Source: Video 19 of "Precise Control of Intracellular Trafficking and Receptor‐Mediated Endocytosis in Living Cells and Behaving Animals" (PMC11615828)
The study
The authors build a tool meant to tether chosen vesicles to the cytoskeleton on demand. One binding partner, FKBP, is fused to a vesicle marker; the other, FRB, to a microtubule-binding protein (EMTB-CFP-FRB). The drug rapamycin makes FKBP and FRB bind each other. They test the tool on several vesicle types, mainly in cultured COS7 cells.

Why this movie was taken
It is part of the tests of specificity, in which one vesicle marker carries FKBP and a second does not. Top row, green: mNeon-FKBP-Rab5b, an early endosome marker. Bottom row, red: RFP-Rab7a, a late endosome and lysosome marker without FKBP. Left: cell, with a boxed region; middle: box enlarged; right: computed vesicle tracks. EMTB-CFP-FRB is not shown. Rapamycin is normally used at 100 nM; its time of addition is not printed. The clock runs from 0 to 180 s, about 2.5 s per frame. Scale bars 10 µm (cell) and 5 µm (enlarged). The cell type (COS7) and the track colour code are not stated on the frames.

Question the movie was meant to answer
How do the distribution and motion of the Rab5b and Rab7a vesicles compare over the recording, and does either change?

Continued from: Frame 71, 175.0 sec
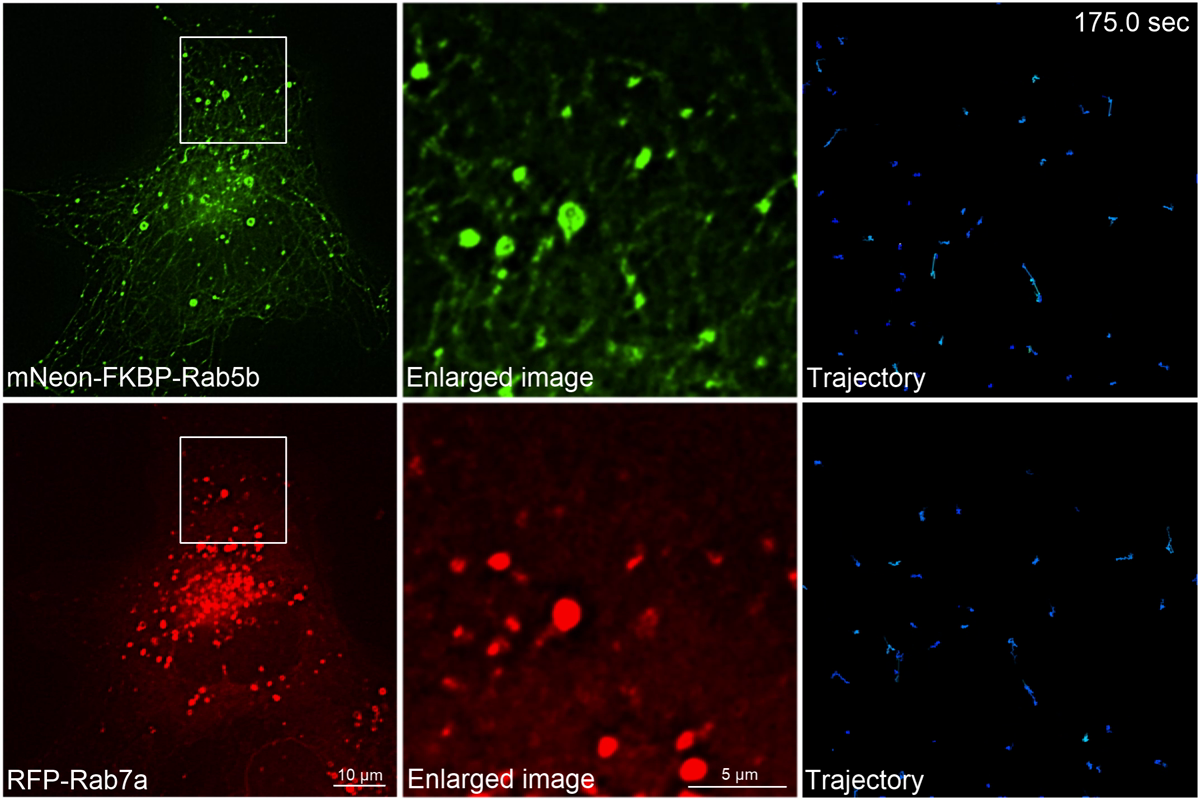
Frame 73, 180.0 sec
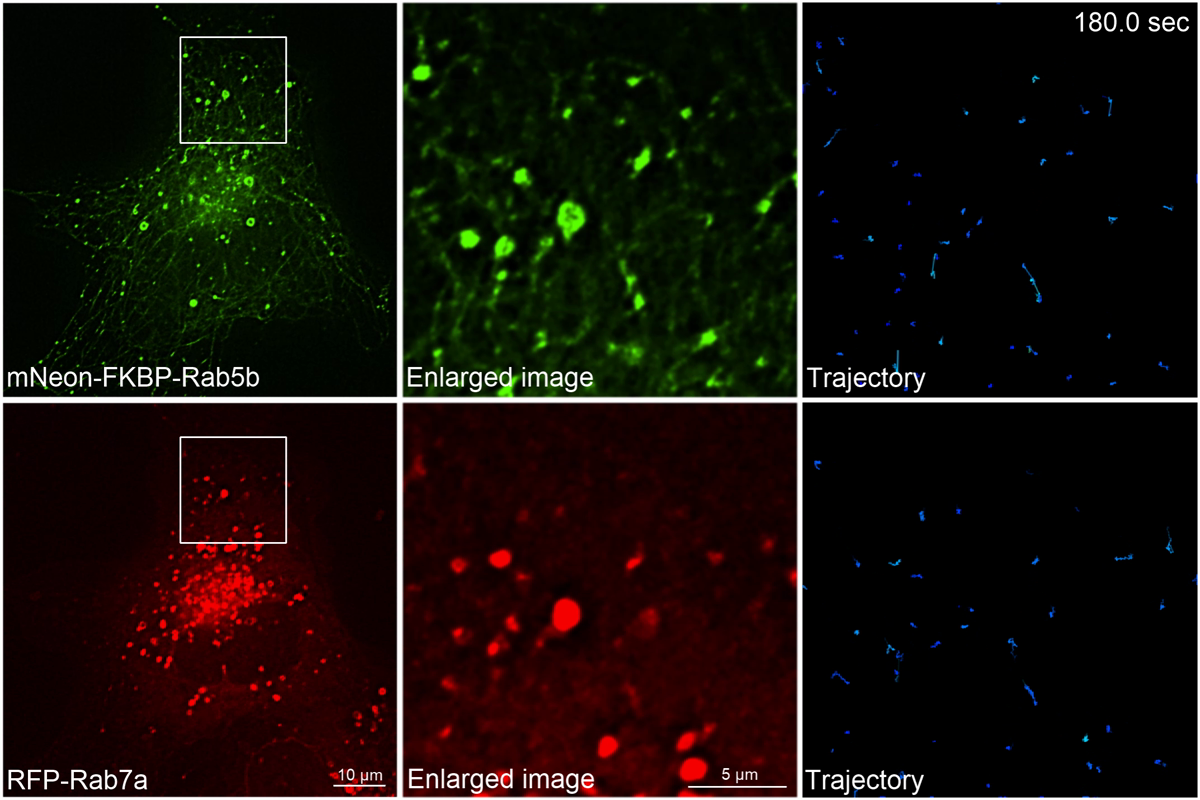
Rapamycin-induced tethering holds to the end of the movie, and nothing new happens in these last 5 s. The swollen Rab5b endosomes, the beaded one and the tubulating one's tail all keep their places. One new straight Rab5b track of about 1 µm appears toward the cell centre, but no endosome clearly makes that run, so the tracker has probably linked neighbouring puncta on a filament.

Over the whole recording, Rab5b endosomes went from intermittent motor-driven runs to near arrest within about 10 s of rapamycin, while Rab5b spread along filaments that are probably EMTB-coated microtubules, over roughly the next half minute. Rab7a never joined that network, which fits FKBP-dependent recruitment. Rab7a vesicles nonetheless stopped in the same seconds, throughout this cell, while Rab7a in what appears to be a neighbouring cell kept moving. Membrane shared with or contacting Rab5b endosomes probably restrains many of them, and motors blocked on crowded microtubules might slow others. Binding therefore looks specific, but arrest does not look selective between these two linked populations.

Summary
Early endosomes carry Rab5 and late endosomes Rab7. Both normally alternate between pauses and runs driven by dynein or kinesin on microtubules. Rapamycin should tether Rab5b vesicles by joining their FKBP to FRB on microtubule-bound EMTB.

Until 90 s, many Rab5b and Rab7a vesicles jittered, while others made runs of about 1–3 µm, sometimes in opposite directions. Endosomes also docked, separated and extended tubules. About 40% of Rab7a spots in the enlarged region lay within 0.4 µm of a Rab5b spot, against 5–10% expected by chance, and some carriers moved with both Rabs.

The label puts rapamycin at 90 s. Within about 10 s the mean step per 2.5 s fell from about 0.25 to 0.07 µm for both populations in the enlarged region. Rab5b began to mark filaments at the periphery by about 95 s, outlined a network by 107.5 s and approached a plateau near 130 s, probably as EMTB-coated microtubules. Some Rab5b endosomes stretched or became beaded in place. Rab7a gained no network. Both stayed largely still to 180 s, except that Rab7a vesicles in what appears to be a neighbouring cell, without clear Rab5b, kept moving.

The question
Before rapamycin, Rab5b and Rab7a vesicles moved alike (tracks at 32.5 and 67.5 s). Afterwards, Rab5b changed in distribution and motion: it spread along filaments (107.5 and 180 s) and its vesicles stopped. Rab7a kept its perinuclear crowd and scattered vesicles without joining the filaments, but its vesicles stopped on nearly the same schedule, across the whole cell (mean step 0.21 to 0.09 µm, against 0.20 to 0.09 µm for Rab5b). In the apparent neighbour it did not slow (0.19 to 0.23 µm).

The movie therefore shows Rab5b-specific recruitment, but arrest of both populations. The neighbour makes a general effect of rapamycin, focus or imaging unlikely. Companion recordings agree: vesicles given the vehicle, or rapamycin without FKBP on the marker, keep moving. It remains one tethered cell, and the neighbour's expression of the tool is not shown.

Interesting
1. Rab7a vesicles stopped without FKBP. Shared or attached membrane is the leading explanation, given the overlap and Rab7a following a Rab5b tail. In companion recordings, tethering LAMP1 also stops Rab7a, whereas tethering TGN38 vesicles leaves peroxisomes moving, which argues against a general block, though much peroxisome motion is short-range. Yet Rab7a vesicles with no detectable Rab5b within about 0.9 µm stopped too. The arrest is sure, its cause is not. Test with endogenous-level Rab5b, a brighter Rab5 label, and an unrelated microtubule cargo in the same cell.

2. Endosomes stopped before the filaments were half coated. A vesicle dense in FKBP may need only a few bonds, while soluble Rab5b fills the microtubules more slowly. In another rapamycin system, rerouting of a tagged adaptor was visible within 3–9 s (PMC2845799). The order is fairly sure; the reason is a guess. Image EMTB with Rab5b and vary rapamycin dose.

3. Endosomes stretched and beaded while pinned: one lengthened from about 1.5 to 3 µm, mostly between 115 and 120 s, and formed two beads by about 165 s. Many bonds may zipper membrane along a microtubule and promote fission. I am unsure, since tubules formed before rapamycin and the tubulating endosome began stretching inward at 85 s. Test with a membrane dye and dynein or kinesin inhibition.

